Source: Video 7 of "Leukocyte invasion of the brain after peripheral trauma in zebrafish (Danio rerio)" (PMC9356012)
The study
The authors cut off the tail tip of anaesthetised zebrafish larvae at 3 days post-fertilization, as a model of peripheral trauma, and study white blood cells (leukocytes), inflammation and behaviour afterwards, including the role of the cytokine gene il1b.

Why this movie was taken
It is one of several examples of leukocyte behaviour in and around the brain, filmed live by time-lapse light-sheet microscopy at 4 days post-fertilization. The line is Tg(kdrl:GFP;coro1a:DsRed): kdrl:GFP labels blood vessel lining cells (apparently the white to pale green network) and coro1a:DsRed labels leukocytes, mainly macrophages, neutrophils and lymphocytes (apparently magenta). Single panel. Red arrows were added by the authors to point out leukocytes. The main text cites this movie for larvae with tail amputation, but its own caption does not state the treatment. No clock or scale bar is seen in the two frames checked; frame interval is not given. Many frames are repeats.

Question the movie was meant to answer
Where are the leukocytes relative to the vessels and the tissue around them, and do they move or change shape over time?

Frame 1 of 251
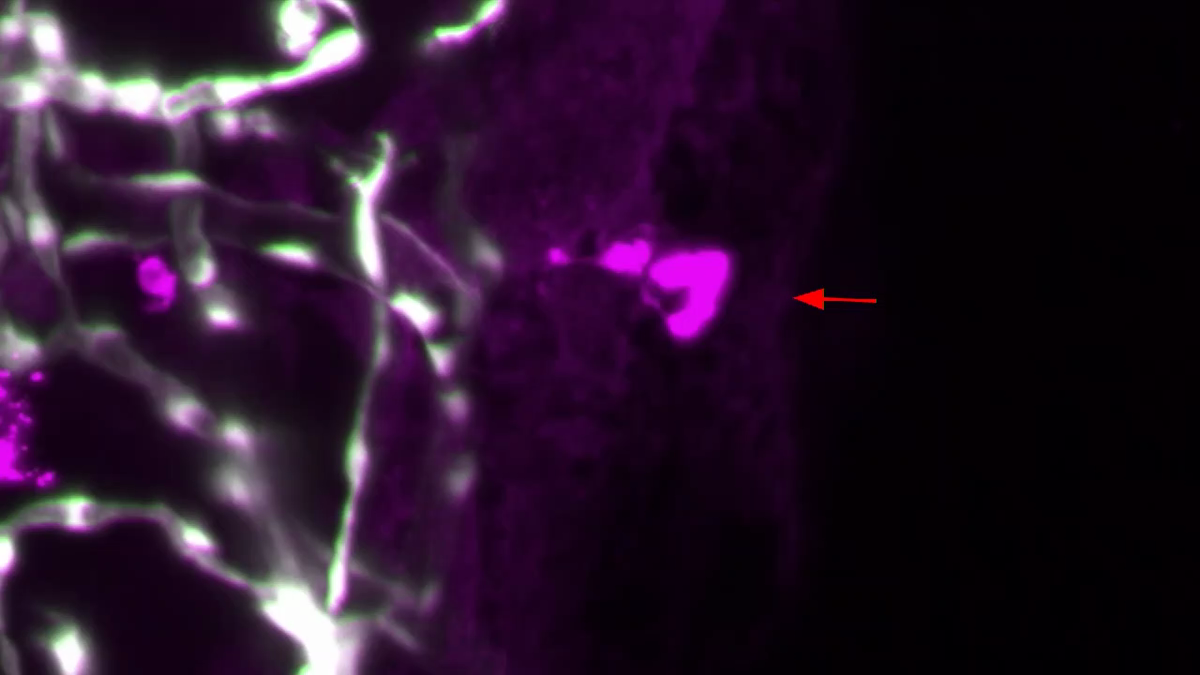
Endothelial tubes carry blood through and around this 4-day-old larval brain, while leukocytes patrol either inside them or in the surrounding tissue. The field probably lies on one side of the hindbrain, just behind the midbrain-hindbrain boundary. kdrl:GFP outlines the vessels as a branching network, and the brighter swellings along them are probably endothelial cell bodies around their nuclei. Leukocytes carry coro1a:DsRed; coronin-1A binds actin, whose remodelling lets these cells extend protrusions, crawl and engulf material. The vessels also give signal in the DsRed channel, so a leukocyte inside a bright vessel could be hidden. In other work, coro1a-labelled microglial precursors migrate into the zebrafish midbrain from 2.5 to 3 days [PMC9386030], and microglia have just settled in the optic tectum by day 3 [PMC6451432], so leukocytes here need not mean injury. The study asks whether a distant tail wound changes leukocyte behaviour around the brain, although this larva's treatment is not stated.

The arrowed leukocyte lies beyond the labelled vessels, near the tissue's outer margin, so it appears to be extravascular. It is large and curved around a dark notch, suggesting a spread, macrophage-like cell. Two smaller DsRed-positive bodies, joined by a faint strand, line up between it and the vessels; the nearer one abuts it and sends a short process across the mouth of the notch. They could be its protrusions, fragments or a neighbouring cell, and the notch could be a cup or just the space around that process. Another, rounder leukocyte with a paler centre sits between vessels, and a granular cluster farther into the network could be a vesicle-filled phagocyte or debris. One frame cannot show whether any of them is migrating.

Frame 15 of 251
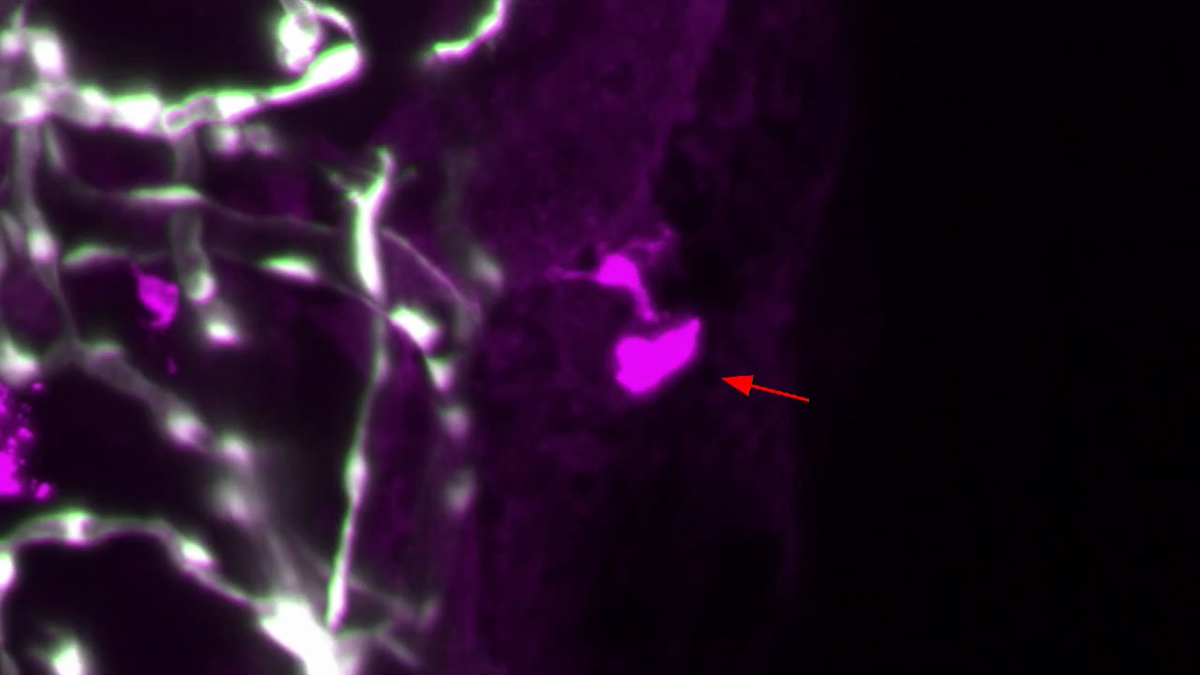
The arrowed leukocyte is crawling through tissue outside the labelled vessels, reshaping as it goes. It opens from a hooked form into a smooth, curved rod, then shortens into a lobed body with one tapered end, and its displacement exceeds the slight shift shared by the vessels. This fits amoeboid migration, probably actin pushing the front while myosin contraction pulls in the rear. A neutrophil or a compact, motile macrophage could do this. The notch vanished as the cell unfolded, so my suggestion of cupping is weakened.

The two smaller bodies now look like one branched cell, as a thin process links them. Its soma stays nearly in place while the vessel-side bead thins, branches reach outward and a thicker process points toward the crawling cell, resembling a macrophage probing its surroundings. Contact or signalling between the two is unproven.

The leukocyte between the vessels becomes more angular without travelling. Because most frames repeat, these are only a few true time points, so speed cannot be judged.

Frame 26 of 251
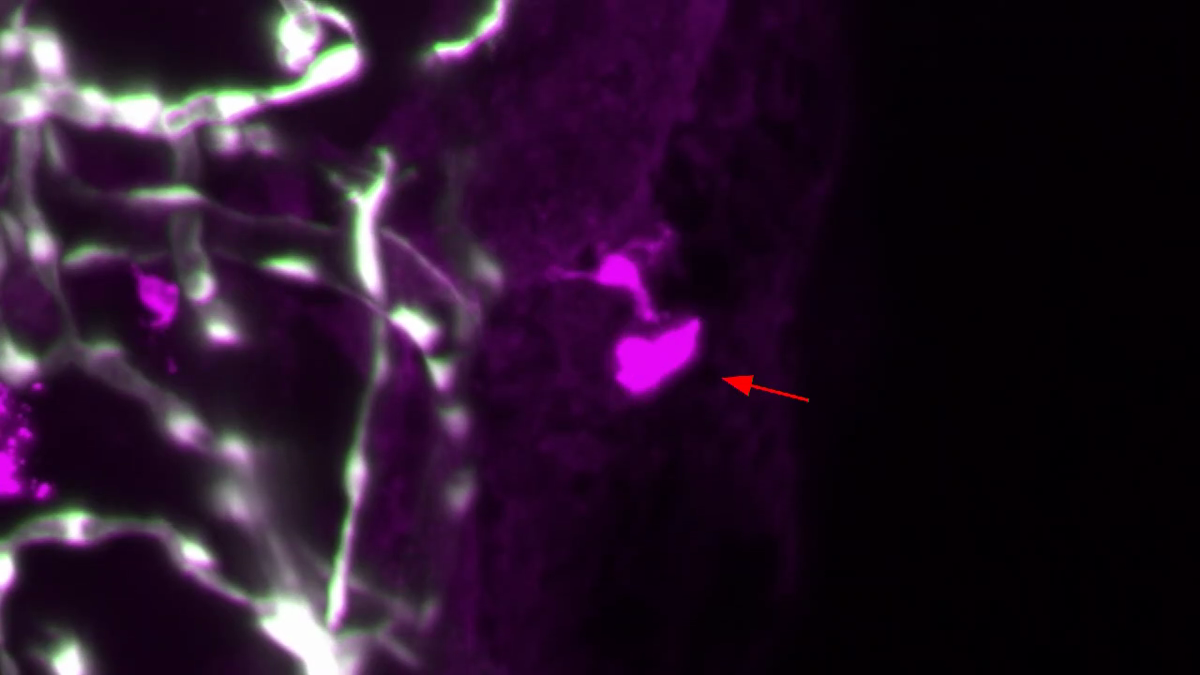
The leukocytes show no new behaviour over this interval: the crawling cell keeps its lobed body and tapered end, and its branched neighbour keeps every fine process. Even the small granules in the cluster among the vessels hold their exact places. Living macrophages and neutrophils usually ruffle and probe even when they stay put, so stillness this complete, in all cells at once, most likely means one time point is being shown repeatedly. It is not evidence that the arrowed cell has stopped migrating or settled beside its neighbour.

The held view does help with their relationship. The branched cell's thick process ends just short of the crawling cell, with a narrow dark gap between them, so they look like two separate cells lying very close together. Membrane too thin or dim to see could still bridge that gap, so contact remains open.

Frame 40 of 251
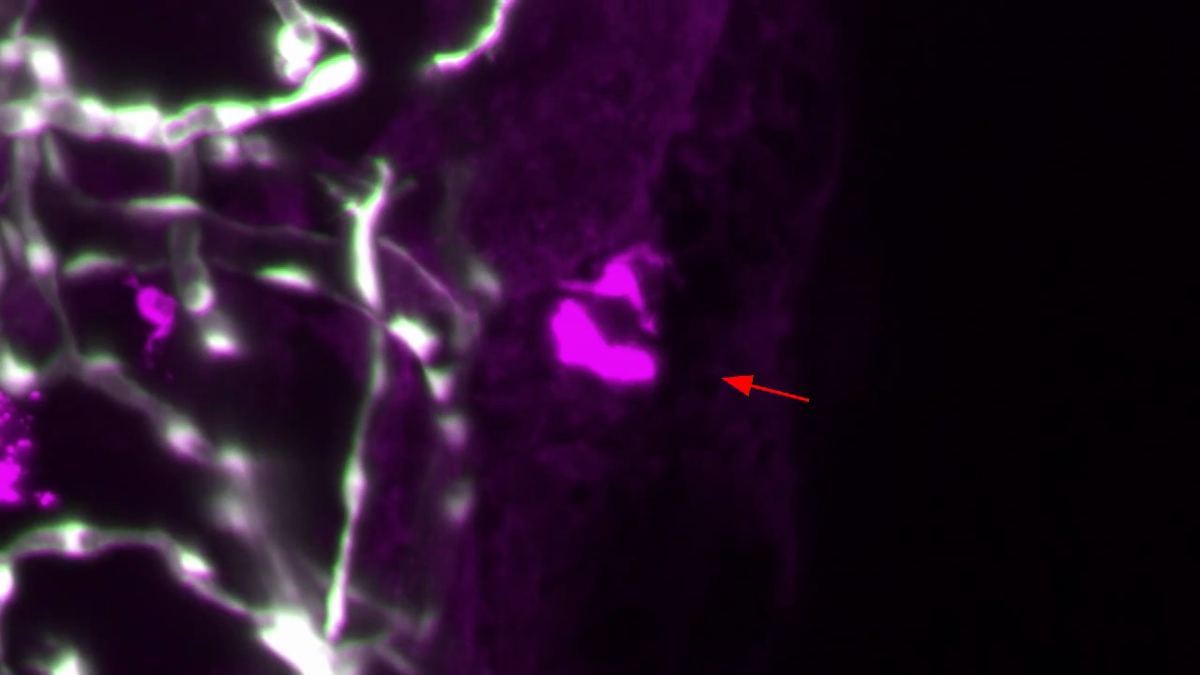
The arrowed leukocyte is migrating again, now toward the vessels, which supports reading its earlier stillness as a repeated time point. It first broadens and pushes out a blunt vessel-side protrusion, then bends into a boomerang whose leading arm turns up toward its branched neighbour, while its outer end withdraws. Extending one end and retracting the other fits amoeboid crawling; the bend could mean it is rounding an obstacle or being drawn toward the neighbour. It remains outside the labelled vessels.

The branched cell stays anchored and remodels its processes. Its vessel-side process swells into a bead at the tip, then shortens, while its thick process turns knobbly and thins without following the crawling cell. Such turnover suggests macrophage-like probing and argues against a stable attachment there, although the crawling cell's new arm now lies close to the vessel-side process.

The leukocyte between the vessels keeps its body in place around a paler centre, perhaps its nucleus or a vacuole, and sends a thin process toward the oblique vessel nearby.

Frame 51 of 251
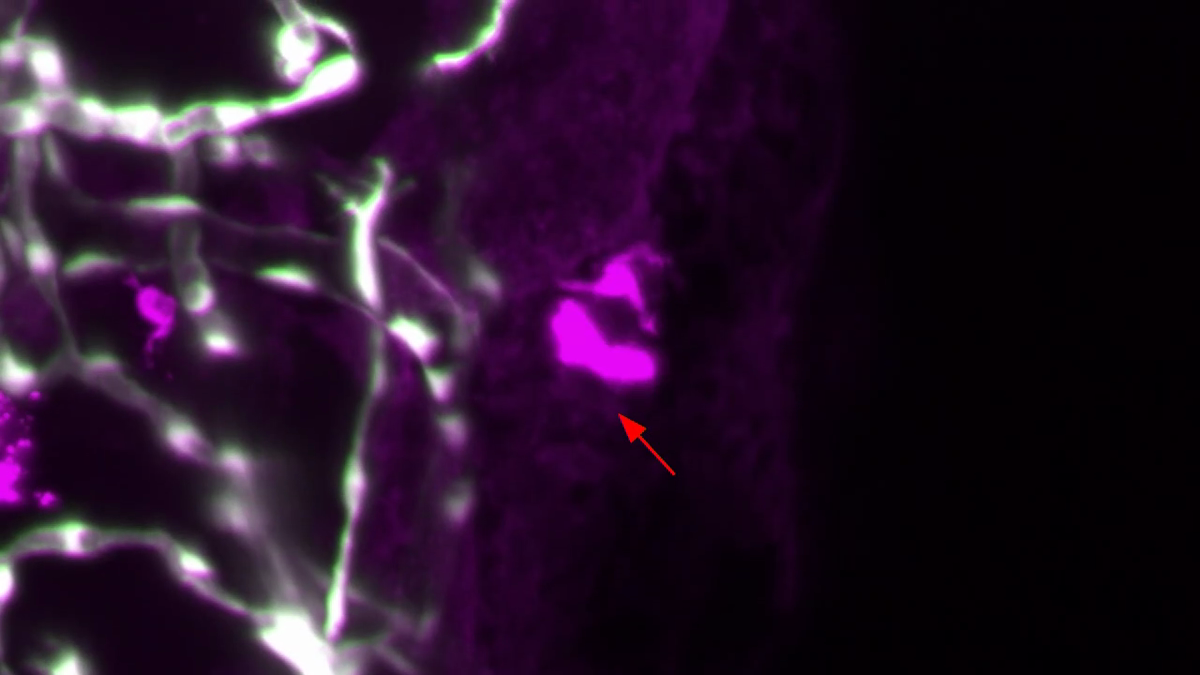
The leukocytes do not visibly advance over this interval: the arrowed cell keeps its boomerang bend, the branched cell keeps each process, and the cell between the vessels keeps its dark centre and thin tail. As before, stillness this complete in every cell points to one time point being held, so it says nothing about whether migration has paused. The authors' arrow has been re-aimed at the same bent cell, which supports treating it as one individual followed through its shape changes.

The held view shows that the two neighbours together border a small DsRed-poor pocket, with the bent cell's two arms each lying near a different process of the branched cell. The pocket may hold an unlabelled cell or matrix that the crawling cell is bending around, although two cells overlapping at different depths could look similar. Dark gaps remain at both approaches, so neither contact nor shared engulfment is shown.

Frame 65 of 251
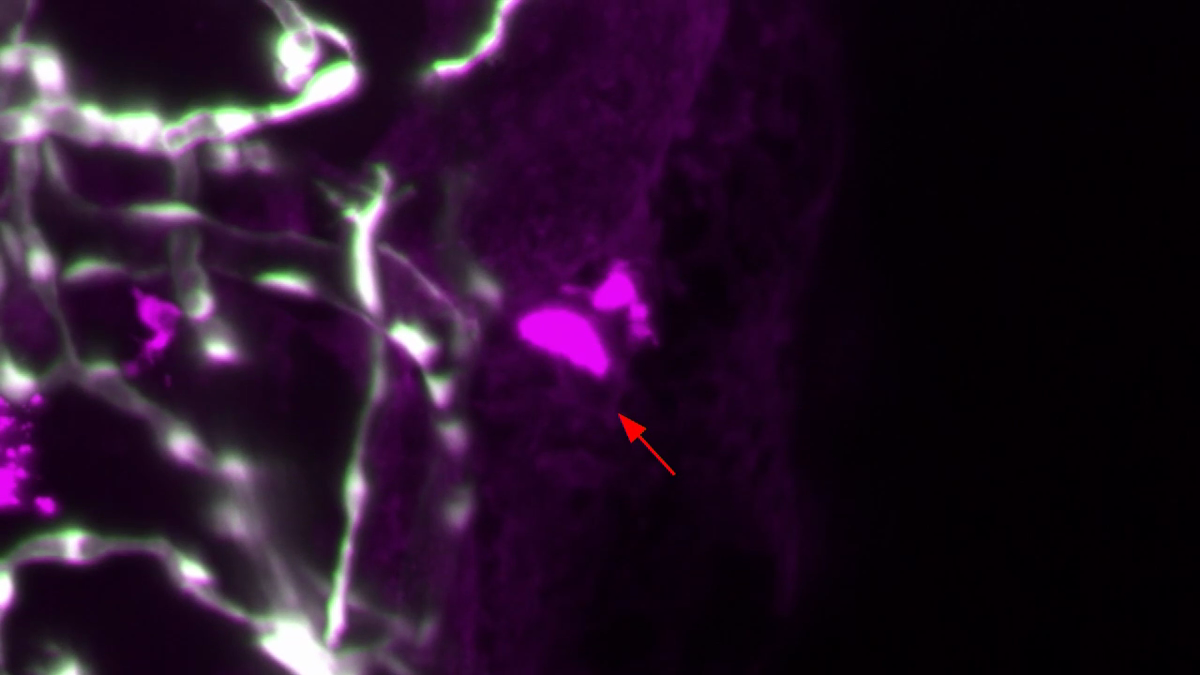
The arrowed leukocyte continues crawling toward the vessels, its front passing its branched neighbour. In two steps, its bend straightens, its outer arm is pulled in, and its body becomes a teardrop with a broad vessel-side front and a tapered rear. Front and rear both advance well beyond the slight vessel drift, so this is travel, probably driven by actin protrusion ahead and myosin contraction behind. The cell passes the neighbour rather than turning into it, which weakens my idea that it was being drawn there; the bend may have been a detour or a passing change of direction. A dark gap still separates it from the nearest labelled vessel.

The branched cell keeps its position but thins its vessel-side process, loses much of its fine outer arbor and becomes beaded along its thick process, consistent with continued macrophage-like probing. The leukocyte between the vessels turns more ragged and lengthens its process until a beaded tip lies close to the oblique vessel, so it is probing that wall while its body stays put. Its paler centre persists through the reshaping, which favours a nucleus or vacuole over a passing fold.

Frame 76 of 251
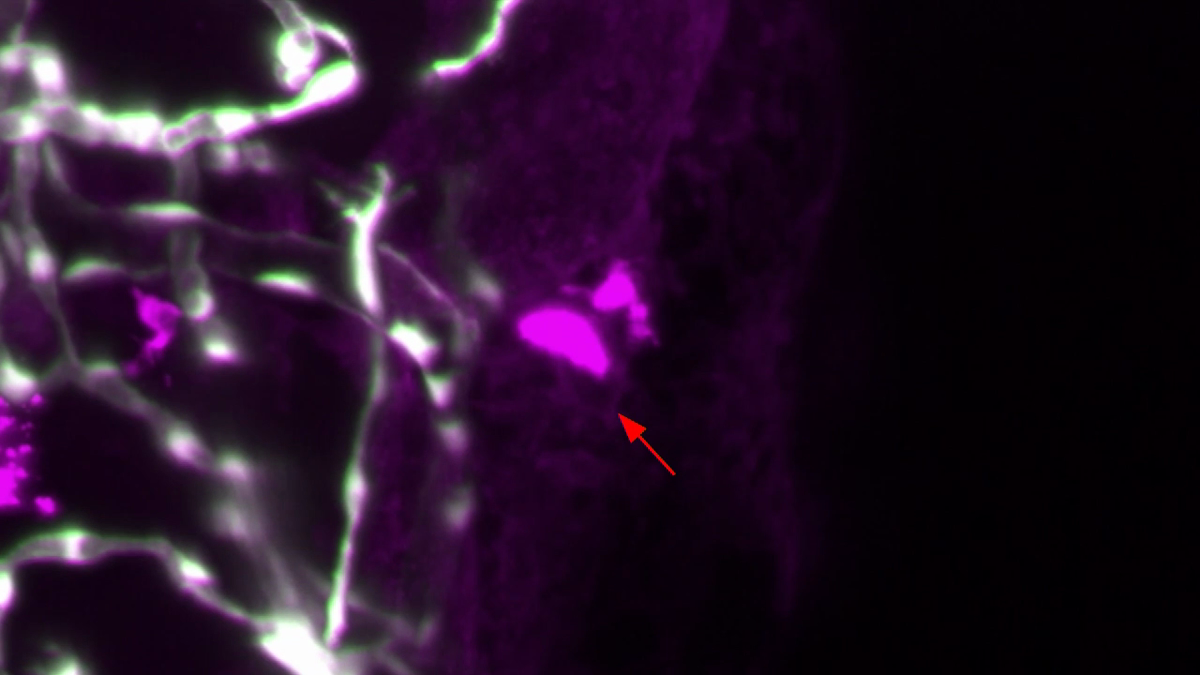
The leukocytes make no visible progress over this interval: the crawling cell keeps its broad vessel-side front and tapered rear, and the branched and ragged cells keep their outlines. Because all of them are still together, this again most likely shows one time point held on screen, not a pause in migration or an arrest beside the vessel.

The held view shows that although the crawling cell's front has passed its branched neighbour, its rear still lies close beside that cell. A dark gap still separates its front from the labelled endothelium, so there is no sign of vessel contact or entry.

Among the vessels, one stout kdrl:GFP-positive segment ends in several fine spikes, resembling an endothelial tip cell with filopodia. In the zebrafish midbrain, vessels both sprout and are pruned between 1.5 and 7.5 days [PMC3419171], so this could be a growing tip, but no extension is visible here.

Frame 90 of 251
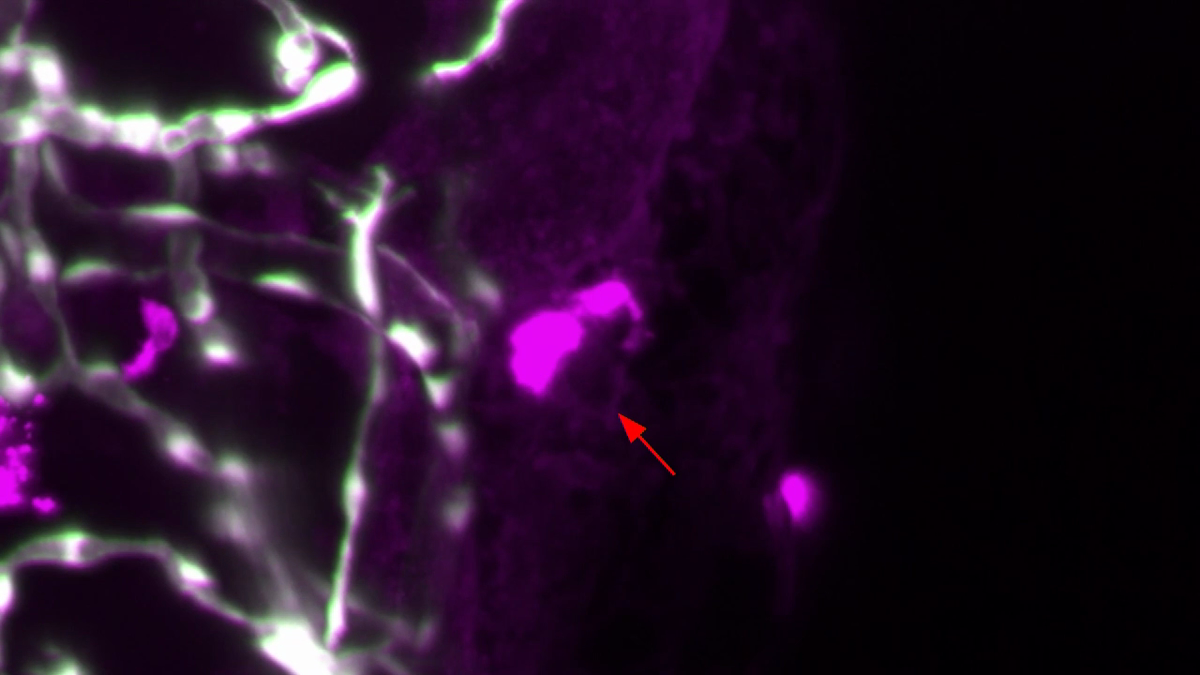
The arrowed leukocyte stops gaining ground toward the vessels and turns beside them. Its tapered rear is pulled in first, leaving a compact, lobed body; after a held time point, a new taper points roughly parallel to the nearest vessels. Its vessel-side edge barely advances, so the cell is probably redirecting its actin-driven protrusion, either by chance or because the vessel border resists it. It remains extravascular.

The branched cell flattens and extends toward it, and a strong DsRed bridge now joins them, brighter than the link across the notch when the movie opened. This suggests touching membranes, although overlap in depth is possible and no transfer or engulfment is visible.

A compact leukocyte appears at the tissue's outer margin between two time points, far from labelled vessels. It probably crawled in from another depth or outside the field; its route is unseen. The leukocyte between the vessels thickens the process it had sent to the oblique vessel and shifts its body toward that vessel, as if crawling along its own extension. Its raggedness was therefore probably reversible remodelling, not fragmentation.

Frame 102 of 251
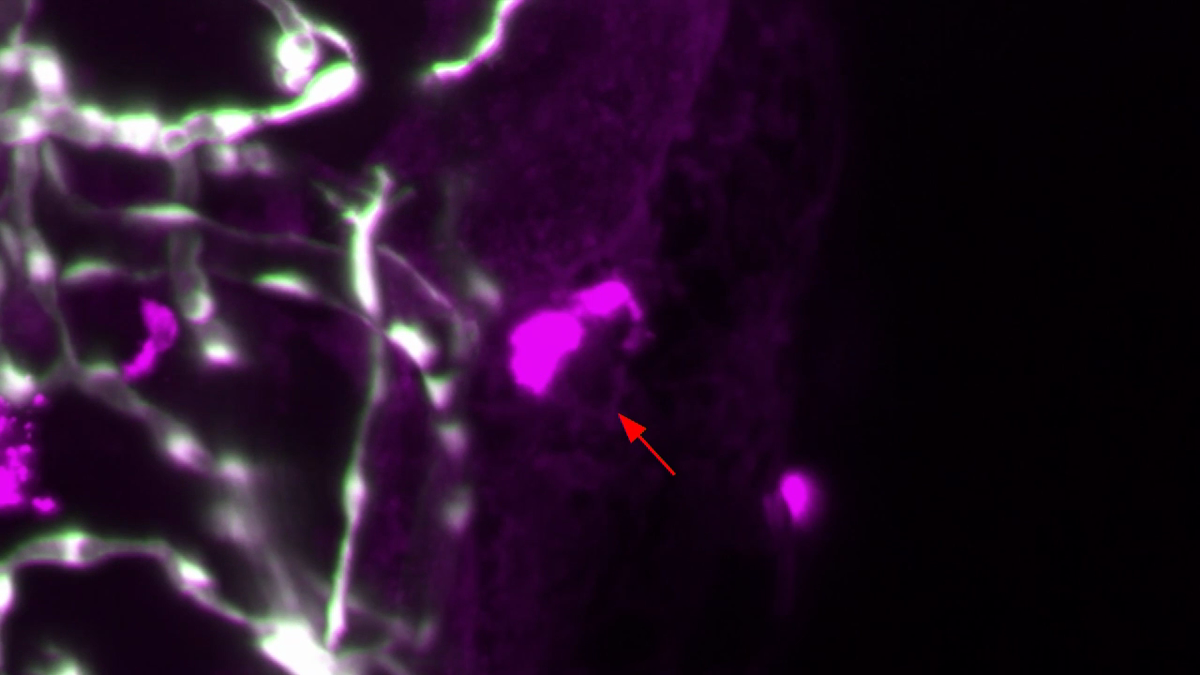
The leukocytes make no visible progress over this interval. The crawling cell keeps its lobed body and its taper alongside the vessels, and the branched neighbour, the cell between the vessels and the newcomer at the outer margin all hold their outlines. With even the fine granules in the cluster unchanged, this is again most likely one time point held on screen, so the apparent contact cannot be called lasting.

The held view does show how the two neighbours meet. A narrow, dimmer DsRed bridge joins the branched cell's body to the crawling cell's upper edge, more like a short process reaching across than two bodies merging. This fits a macrophage-like cell touching its neighbour, but the crawling cell is too bright for any membrane boundary to be seen, and overlap in depth remains possible. A dark gap still separates the crawling cell from the endothelium, so it remains apparently extravascular.

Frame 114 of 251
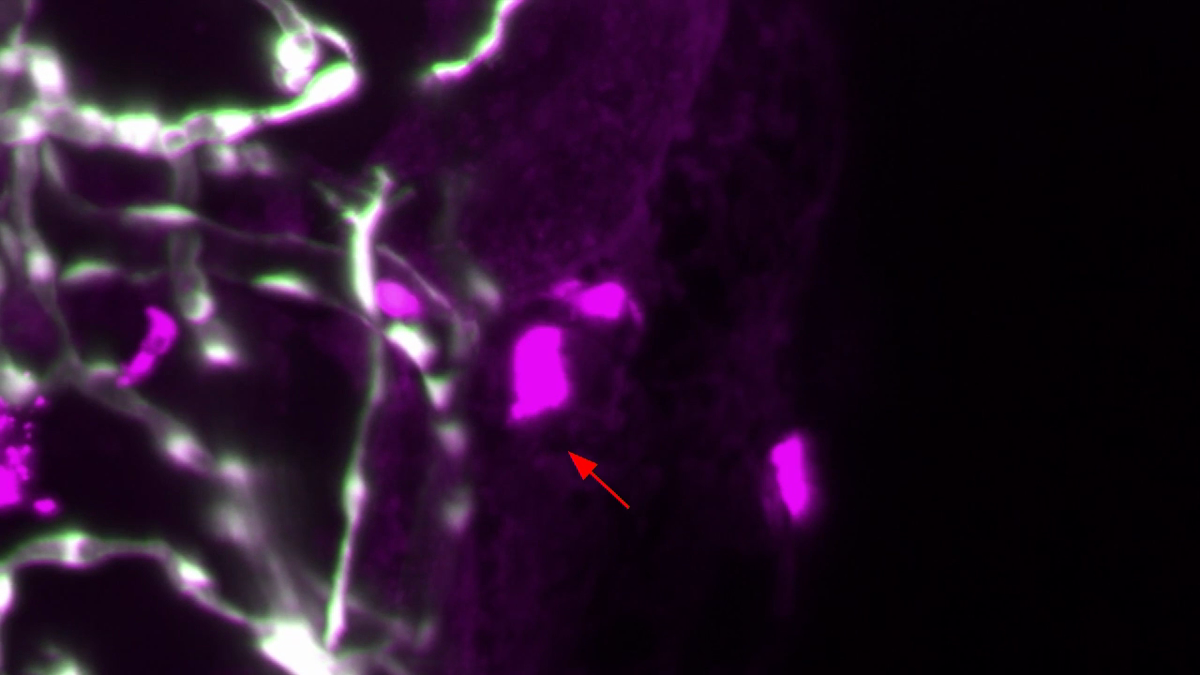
The arrowed leukocyte slides on alongside the vessels and detaches from its branched neighbour in a single step, after which one time point is apparently held. Its leading end advances into a small pointed foot and its rear follows, while its vessel-side edge stays put. This supports redirected amoeboid crawling, still outside the labelled endothelium. A clear dark gap reopens where the bridge was, so any contact was brief and is unlikely to have been stable adhesion or engulfment.

The branched cell stays anchored, withdrawing much of its outer arbor while short processes extend on its vessel side, as expected of macrophage-like probing. The leukocyte between the vessels keeps its paler centre, and the tip of its process now overlaps the edge of the oblique vessel.

A smooth, oval, paler cell appears among the vessels, against the stout spiked segment. It is nearly as bright in DsRed as the others but also gives some signal in the kdrl:GFP channel, so it may lie with endothelium in front of or behind it. It could be inside a lumen, just outside the wall or at another depth; its arrival is unseen, so this is not evidence of vessel exit.

The leukocyte at the outer margin elongates from a compact body into a rod, either by stretching to crawl or by entering the imaged plane more fully.

